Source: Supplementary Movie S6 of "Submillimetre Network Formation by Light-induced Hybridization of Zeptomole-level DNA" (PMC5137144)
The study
The authors focus an infrared laser into a small droplet containing DNA-coated gold nanoparticles and dilute target DNA, and test how light affects DNA hybridization and particle behaviour. It is cell-free, with synthetic DNA.

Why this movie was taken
It is one of a set comparing target sequences with the same probes. The probes are 30-nm gold particles carrying 12-base poly-T DNA; here the 24-base target is all T (TTTT, 100 pM), a perfect mismatch. Other movies use AAAA (complementary), AATT and TATA. Single panel, bright-field transmission through a 100x oil objective, CCD at 15 frames/s, no fluorescent marker. The 1064-nm laser (43 mW after the objective, spot about 1 µm) is set 37.5 µm from the droplet edge and 24 µm above the coverslip, near the air-liquid interface. The opposite side of the droplet was irradiated earlier. Recording starts with irradiation. No printed clock or scale bar; playback speed is uncertain.

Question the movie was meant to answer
What, if anything, happens to the nanoparticles near the droplet edge during laser irradiation when the target DNA is mismatched?

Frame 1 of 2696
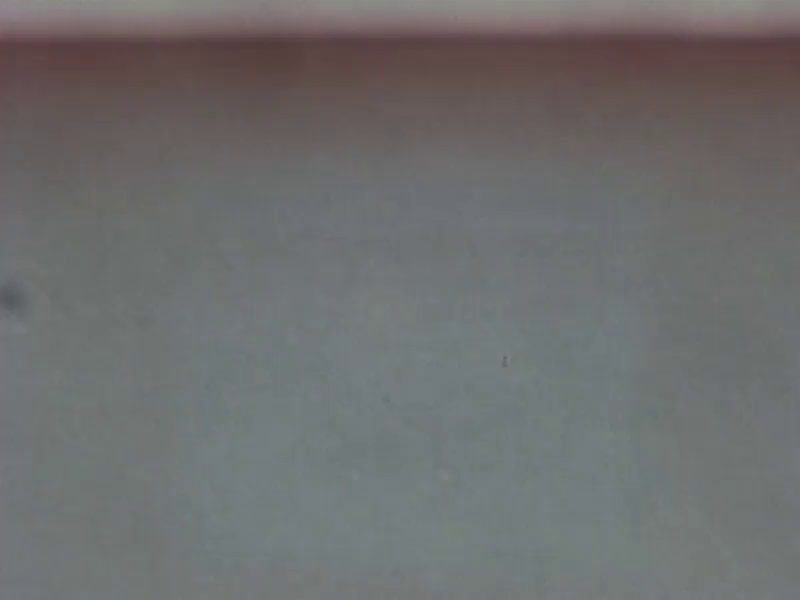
The system is a cell-free model of DNA recognition: 30-nm gold particles, each carrying a coat of 12-base poly-T strands, share a droplet with dilute 24-base targets. A target of 24 adenines could pair 12 bases with a strand on one particle and 12 with a strand on another, bridging them into a network. The all-T target used here offers no Watson-Crick partner, and the charged DNA coats should keep the particles apart.

The infrared laser can push or gather particles by optical force, and mild heating and evaporation near the edge may drive flows that carry them. Light could therefore raise local concentration without any base pairing, so this movie tests whether crowding alone makes particles collect or stick.

At the start of irradiation the particles appear dispersed: the interior is nearly uniform, as expected when single particles are too small to resolve, and no assembly stands out. A darker absorbing band follows the air-liquid edge. It probably combines refraction by the curved surface with gold already carried outward by evaporation, perhaps helped by the earlier irradiation opposite, but one frame cannot separate these. The few isolated specks could be stray clumps or dirt, and do not show hybridization.

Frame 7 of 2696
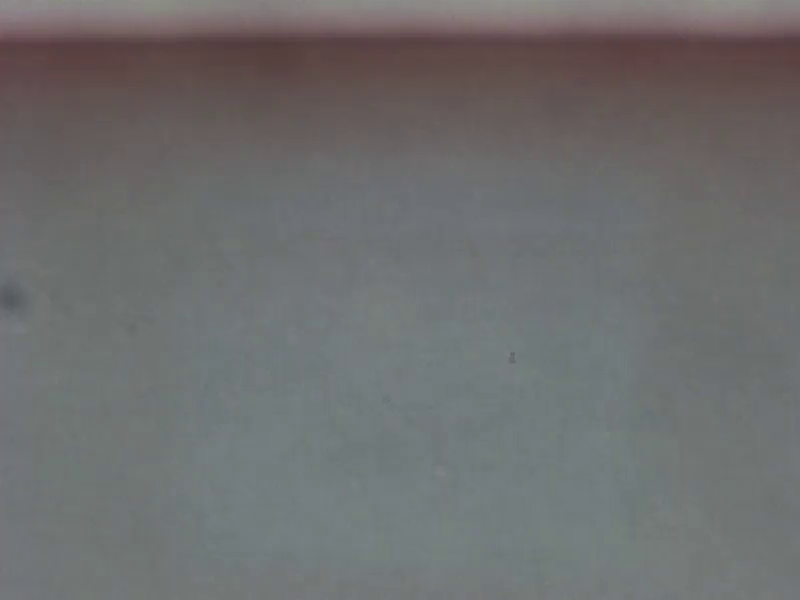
The probe particles show no collective response yet: over these first few frames, well under a second if playback matches the camera rate, the band along the droplet edge keeps its depth and darkness, and no assembly appears near it.

What does move is a small, two-lobed speck in the interior. It shifts slightly toward the edge and sideways, mostly in the first half of the interval. Two fainter pale specks, probably out of focus, drift in other directions, so thermal jostling explains this better than a shared flow or a pull toward the laser. Such short tracks cannot rule out a weak drift beneath it.

Another tiny speck and the blurred spot at the side stay put, so they are probably stuck to glass or lie in the optics. The two-lobed speck is therefore free in the liquid, perhaps a small clump or debris, but it was there at the start and is no evidence of light-induced binding.

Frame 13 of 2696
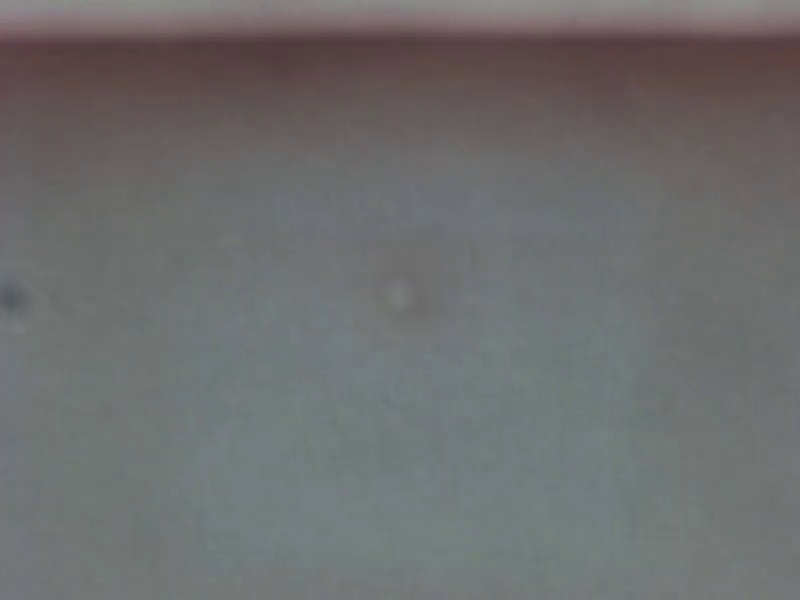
The droplet now responds locally, probably because the laser has just begun to act. Between frames 7 and 9 a pale spot with a faint, lopsided dark surround appears in the interior and then holds its place, as a fixed focus would, whereas a drifting clump would move. The earlier frames therefore probably preceded effective irradiation, so the jostling in them is a baseline.

This onset takes about a tenth of a second at camera rate, too fast for slow accumulation from the whole droplet. Likely causes are local heating that bends the transmitted light or dimples the nearby liquid surface, or leaked laser light. The dark surround could include gold drawn in from close by, but nothing here shows particles binding.

The free specks are no longer visible, perhaps carried off or out of focus by a starting flow; the tiny speck I called stuck has faded too, so that reading is doubtful. The edge band has not clearly changed.

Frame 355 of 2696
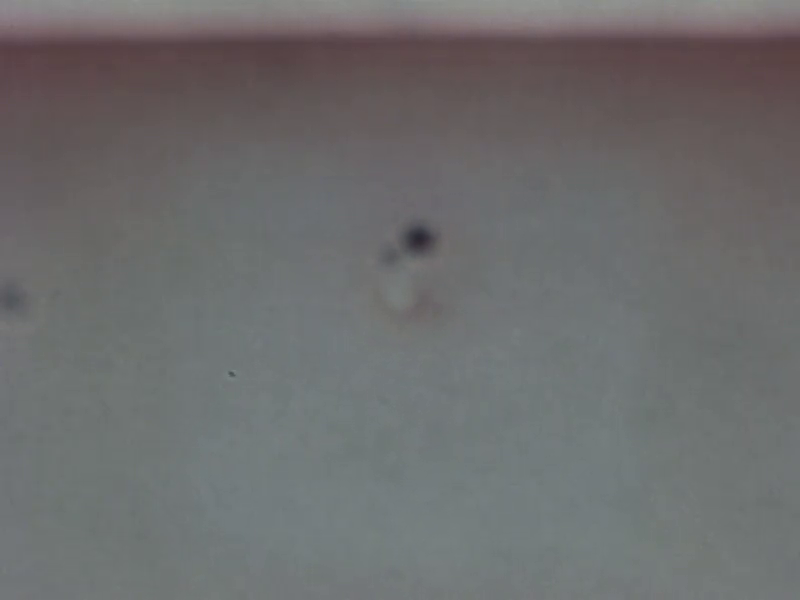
Material now collects beside the presumed laser focus, despite the mismatched target. Over roughly 23 s at camera rate, the absorbing haze around the pale spot first deepens, with the same tint as the edge band, which suggests gathered but still dispersed gold. Small dark bodies come and go beside the focus from about 3.4 s, on changing sides, and by about 12 s one compact, dark body persists on its edgeward side while the haze has thinned.

That body wanders sideways but stays several micrometres edgeward of the focus, so it is not simply pinned in the beam. It may sit where heat-driven flow slows or turns, perhaps with optical forces contributing. Flow is now visible: two pale specks on the interior side drift together toward the focus at about 2 µm/s, a shared, directed motion unlike thermal jostling. Delivery of existing clumps could therefore feed the body.

Watson-Crick bridging cannot explain this. Crowded gold, swept-in debris or a bubble remain possible, and its darkening may partly reflect focus. The edge band shows no clear change.

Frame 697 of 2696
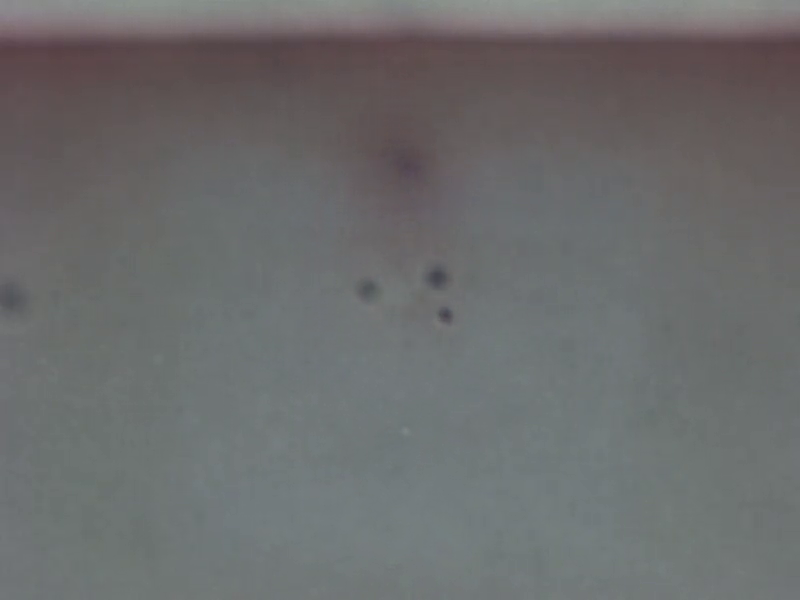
The gathered material near the laser focus proves unstable: after staying compact for most of this interval, about 23 s at camera rate, it leaves for the edge and loosens into a diffuse cloud. Until about frame 671 the dark body keeps its place edgeward of the focus, sometimes elongated or accompanied by a second body. Small clumps probably keep arriving and touching, though overlap at different depths could look the same.

The loss then takes only about a second. A tinted halo grows around the body, which moves edgeward, pales and widens from about 5 to 10 µm, and its absorption takes on more of the dispersed-gold tint. Three smaller bodies surround the focus by frame 697; some may be newly arrived clumps and others fragments.

Defocus alone would blur packed gold without making it more tinted, so the body was probably a loosely held crowd that flow carried off and loosened, as expected without bridging DNA. The blurred side spot is unchanged, so a general focus shift is unlikely. The tint also makes a bubble less likely, but binding remains unproven.

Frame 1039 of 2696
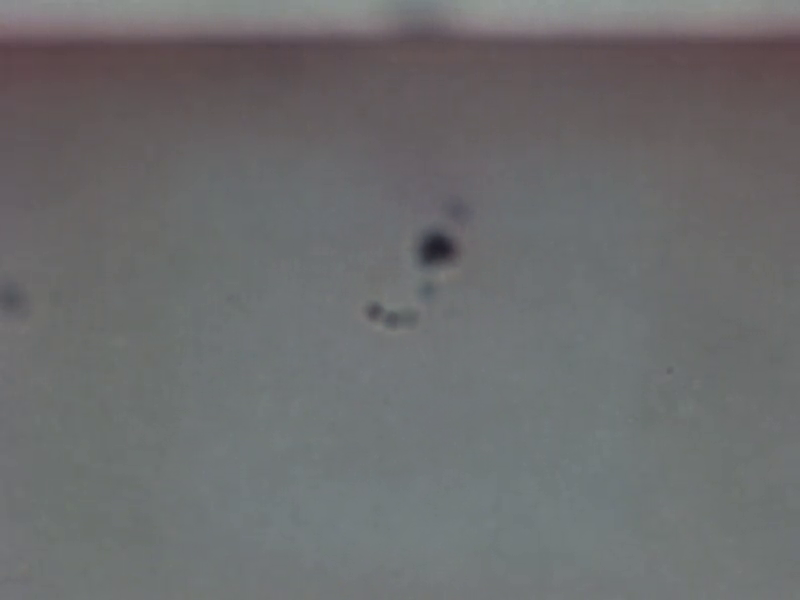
The gold rebuilds a compact body after the earlier loss, so the collecting process is still running despite the mismatched target. The diffuse cloud is gone within about 4 s at camera rate, and a dark body then sits edgeward of the focus. It wanders but generally enlarges, becoming the largest and darkest here, roughly 5 µm across, though sharper focus may add to its darkness.

Small clumps probably feed it. Specks appear in the interior, smaller bodies recur between the focus and the main body, and three now line up beside the focus. A second dark body, in a tinted haze suggesting dispersed gold, appears late in the interval; only one large body remains now. Merging is likely, but the contact is not visible.

Heat-driven flow crowding particles, with nonspecific sticking, fits this better than base pairing. A dark smudge has strengthened just outside the rim, in line with the focus; it could be ejected material, a deformed edge or a refracted image.

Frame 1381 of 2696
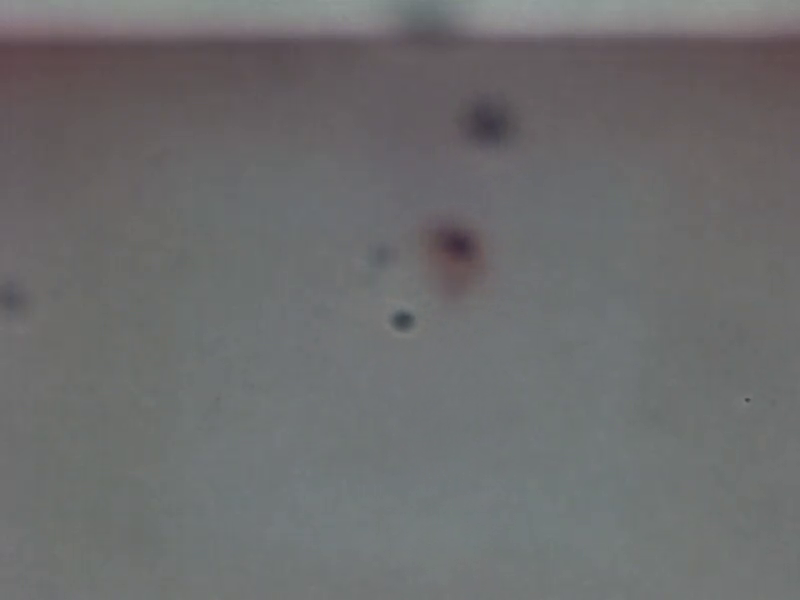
The collecting zone now looks like a conveyor that gathers gold, loses it and gathers again, and the losses take two forms. The large body lasts about 4 s at camera rate, then moves edgeward and pales into a faint tinted cloud within about a second, leaving small bodies near the focus. Two adjoining bodies follow, and by about frame 1290 a large, very dark one has re-formed.

This body leaves intact. From about frame 1321 it travels toward the edge at roughly 4-6 µm/s, blurring but staying dark, compact and neutral, and it is now the blurred body nearest the rim. Behind it, new clumps gather within seconds, and a dark core now sits in a tinted haze.

The directly visible transit shows that flow exports bodies from beside the focus. The haze keeps the tint of separated particles, whereas the intact body is more neutral, as expected if packing couples plasmons, though thickness alone could darken it. Some gatherings therefore seem to be loose crowds and others sticky clumps. Without base pairing, heat-driven flow with nonspecific sticking fits both.

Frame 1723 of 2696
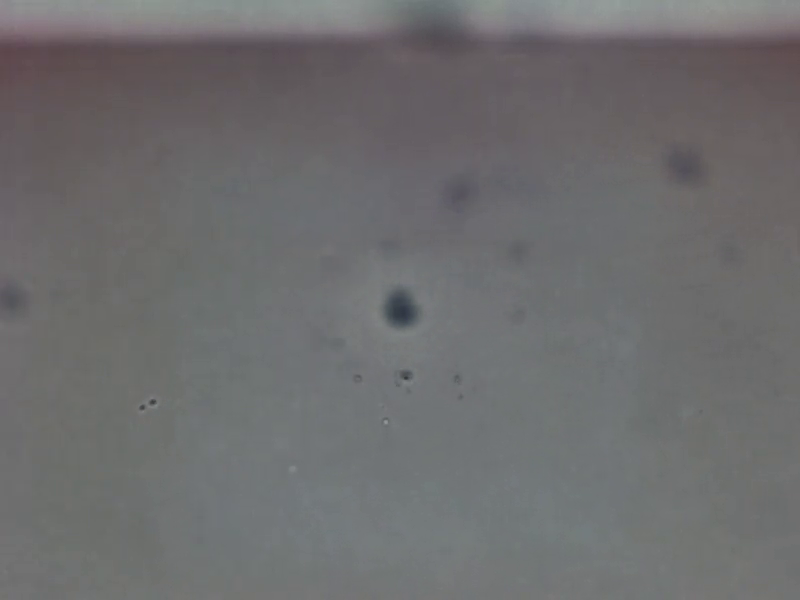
The focus repeatedly refills with compact clumps while others are exported. Dark bodies recur close beside the focus, single, two-lobed or in groups of up to four, with brief gaps between them. Late in the interval a small group gives way to an elongated streak, the site almost empties, and within about 0.7 s at camera rate one larger, darker body with a pale surround stands there. That is quick for gradual packing: clumps arriving from another depth, a sudden merger or a small bubble could each produce it.

Export is clear. The earlier near-edge body reaches the rim and slides along it, and later another moves edgeward, then sideways along the edge, blurring as it goes, as heat-driven circulation could do.

Small, sharp specks lie on the interior side of the focus, probably clumps arriving from there. The tinted haze moves edgeward and fades, so loose gold there may be exported, depleted or packed. With no Watson-Crick bridge, nonspecific sticking is likelier, but binding remains unproven.

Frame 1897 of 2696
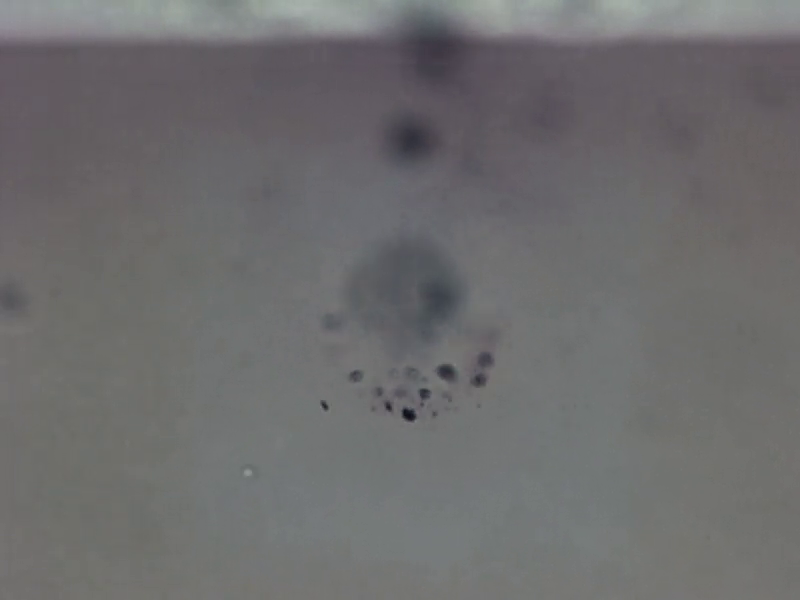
The system shifts from sporadic gathering to sustained accumulation about 117 s into the recording at camera rate. The compact body first divides and nearly vanishes, leaving clumps in an open arc and loose ring. Within about a second a broader, neutral grey disc replaces it, briefly with a pale centre and clumpy rim, and ends about three times the earlier body's width. At nearly the same moment bright lobes appear just outside the rim, and the edge band loses much of its separated-particle tint along its whole length.

Changes at focus, rim and outside together suggest that heating has crossed a threshold, probably because gathered gold now absorbs more light, warms the liquid and drives stronger flow. The lobes may be a deformed edge or condensed vapour. A bubble at the focus could start such flow and would look like the disc, but out-of-focus gold could fill it too.

Many small, sharp clumps now sit on the interior side, while blurred bodies toward the rim fit continued export. A paired speck to the side drifts away, so capture appears local. Clumps remaining distinct while crowded argue against a bonded network, though sticking within each remains possible.

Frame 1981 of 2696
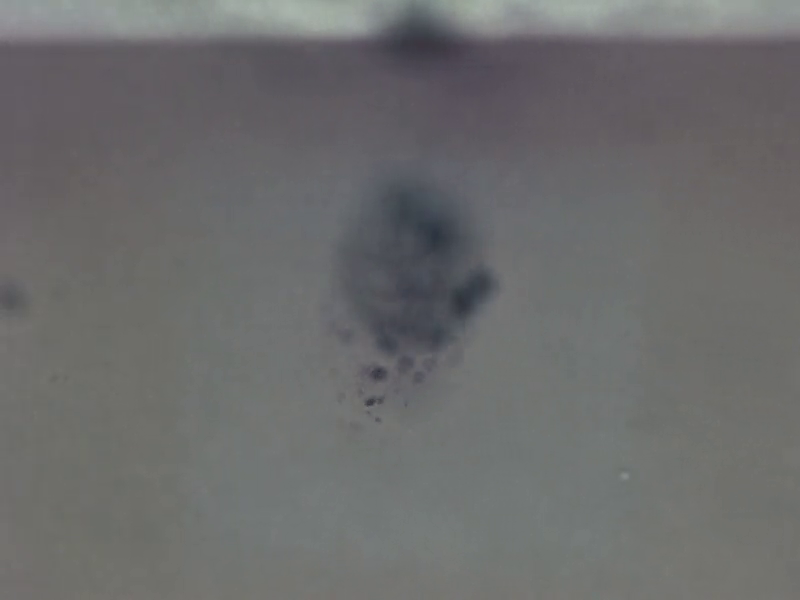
The collecting zone becomes a thicker, longer pile of gold, apparently fed from the interior in pulses. The sharp clumps there largely vanish within about 2 s at camera rate as dark, blurrier clumps appear along the disc's interior and lateral margins, so transfer is likely though not traced individually. Four bodies next form an open arc beside the disc, then only one elongated body remains at its flank as the disc darkens and stretches edgeward. A fresh group of small clumps now trails on the interior side.

The mottled, elongated shape weakens the bubble reading for the whole disc and fits clumps stacked out of focus. Sharp clumps inward and blurred ones edgeward suggest that the flow changes their depth, perhaps along the curved liquid surface.

The blurred body between disc and rim reaches the edge band within a second, and another lies farther along it later, consistent with export. Continued rearrangement of clumps argues for flow-driven crowding, with nonspecific sticking possible, rather than one rigid network.

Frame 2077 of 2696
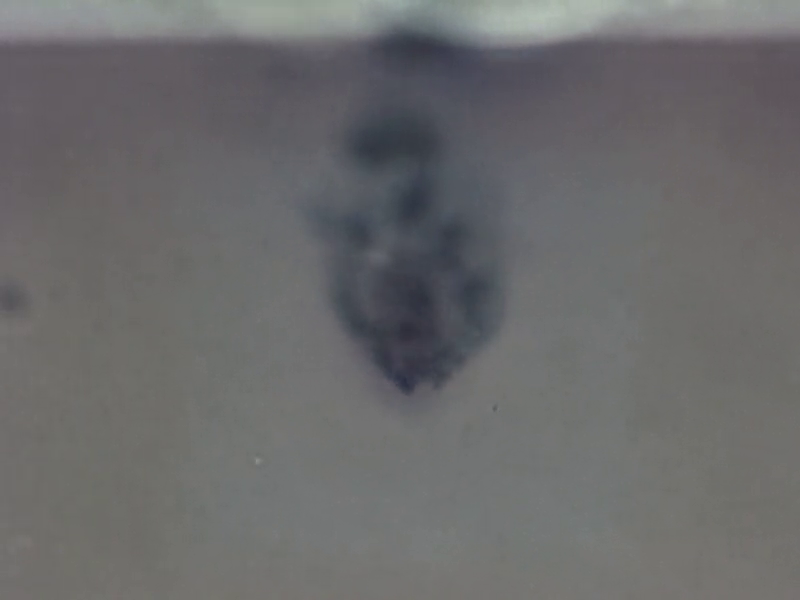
The gold pile works as a through-flow system, taking in clumps at its interior and lateral margins and stretching an exit stream toward the droplet edge. Over about 6 s at camera rate, small, sharp clumps give way to a ladder of larger ones along one flank. These briefly stand apart from the disc, then crowd against it. Dark, blurred bodies next extend from its edgeward end, and one now nearly separates close to the edge band, which strengthens the case for export.

The pile's interior end narrows to a clumpy point, probably where inflow converges. A faint haze with the dispersed-gold tint trails there midway through, so I was too quick to suggest that loose gold was used up; single particles may still be arriving.

Pale gaps and shifting clumps argue against one bubble or rigid network, though nonspecific sticking within clumps remains likely without base pairing. Brighter lobes outside the rim flank the smudge, perhaps from a locally deformed liquid edge.

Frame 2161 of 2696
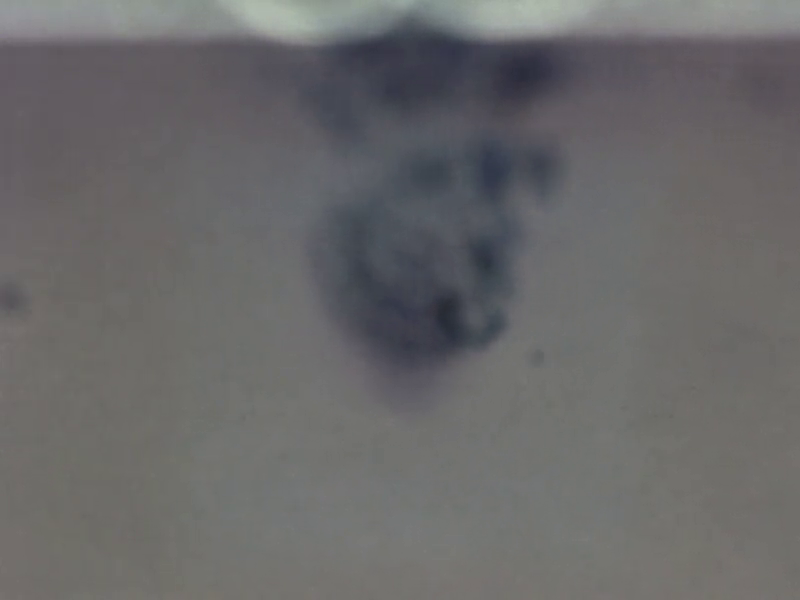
The gold pile now sheds elongated clumps along one flank, and they move toward the droplet edge in roughly one-second steps at camera rate. A hooked, chain-like clump projects from that flank. A similar blurred piece then appears farther edgeward, and the sequence repeats with new arms and hooks. Bodies ahead of the pile likewise reach the edge band, which darkens and broadens, so exported gold probably accumulates there. The flank I called an inlet is therefore at least partly an exit route.

The clumps seem to keep their chain-like form while moving, which suggests that particles within them stick together. With an all-T target, nonspecific attraction between crowded or heated particles, perhaps with damaged DNA coats, is likelier than base pairing.

At the interior tip, the clumpy point gives way to a smooth haze with the dispersed-gold tint. This supports convergence of single particles that pack into darker clumps inside the pile, rather than only delivery of ready-made ones, though out-of-focus clumps could contribute.

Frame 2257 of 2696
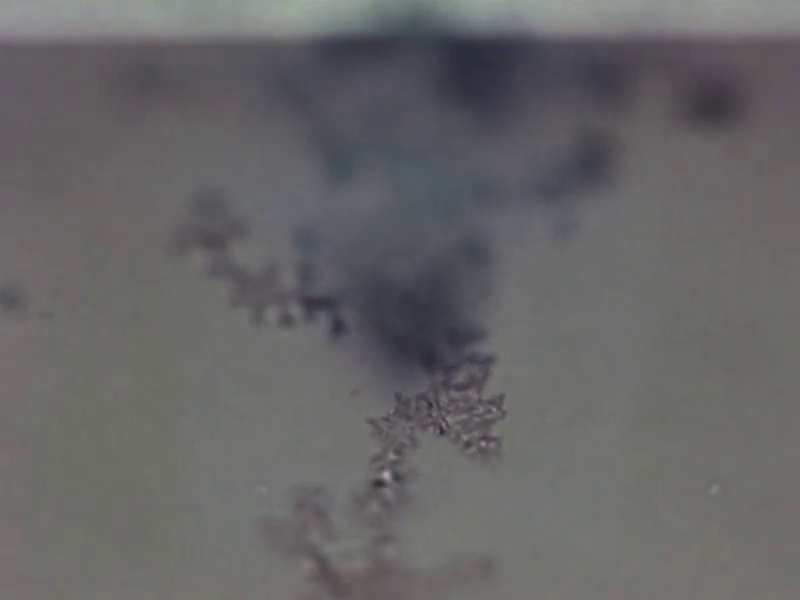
A large, branched gold aggregate drifts in from the interior already assembled and reaches the collecting zone, showing that lasting particle-particle contacts form here without a matching target. For about 3 s at camera rate the pile keeps shedding chain-like clumps. Blurred branches then enter, sharpen into a lacy network tens of micrometres long, and advance edgeward at roughly 15-20 µm/s before slowing sharply at the pile's tip. The network travels largely as one piece, so my earlier case against a bonded network holds only for the pile as a whole.

In other colloids, such ramified shapes arise when particles and clusters stick on contact. Salt, heat or lost DNA coats could allow that; where it grew, perhaps at the earlier irradiation site, was not seen.

At contact the network separates into two visible pieces, by fracture or with the join hidden. The pile loses its rounded outline and clumps spread edgeward, while the bright lobes outside the rim vanish. Probably the arriving gold alters local heating and flow.

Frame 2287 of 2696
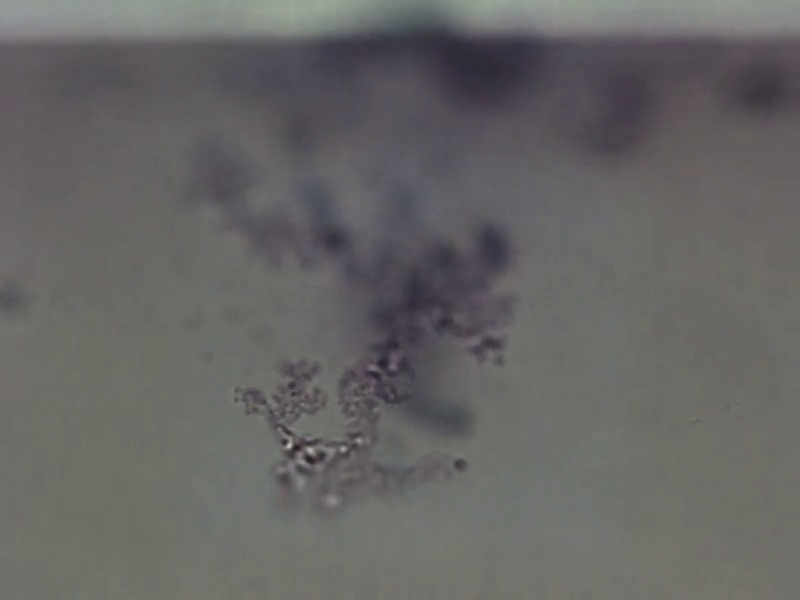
The flow that drove gold toward the edge collapses during this interval, probably because heating stops. For about the first second at camera rate, the branched network's rear still moves edgeward faster than its front, so it bends or tilts against the pile while the connecting arm stays unbroken. Then the network slows, clumps that had been sliding along the rim stop, and a free speck in the open interior drops from about 5-7 to about 2 µm/s.

A jam could stop the network but not distant specks and rim clumps, so loss of the common drive fits better. Companion recordings with other targets also change suddenly at nearly the same time, about 154 s, which suggests that the laser was switched off on schedule, although nothing here marks it.

The leading branches blur as they enter the pile while the trailing ones sharpen, so the network changes depth along its path, perhaps following the curved liquid surface. The pile's dark haze thins, exposing clumps, and a dark, blurred lobe extends inward against the former drift, perhaps as the circulation relaxes. The network's contacts survive; with an all-T target, nonspecific sticking is the likelier bond.

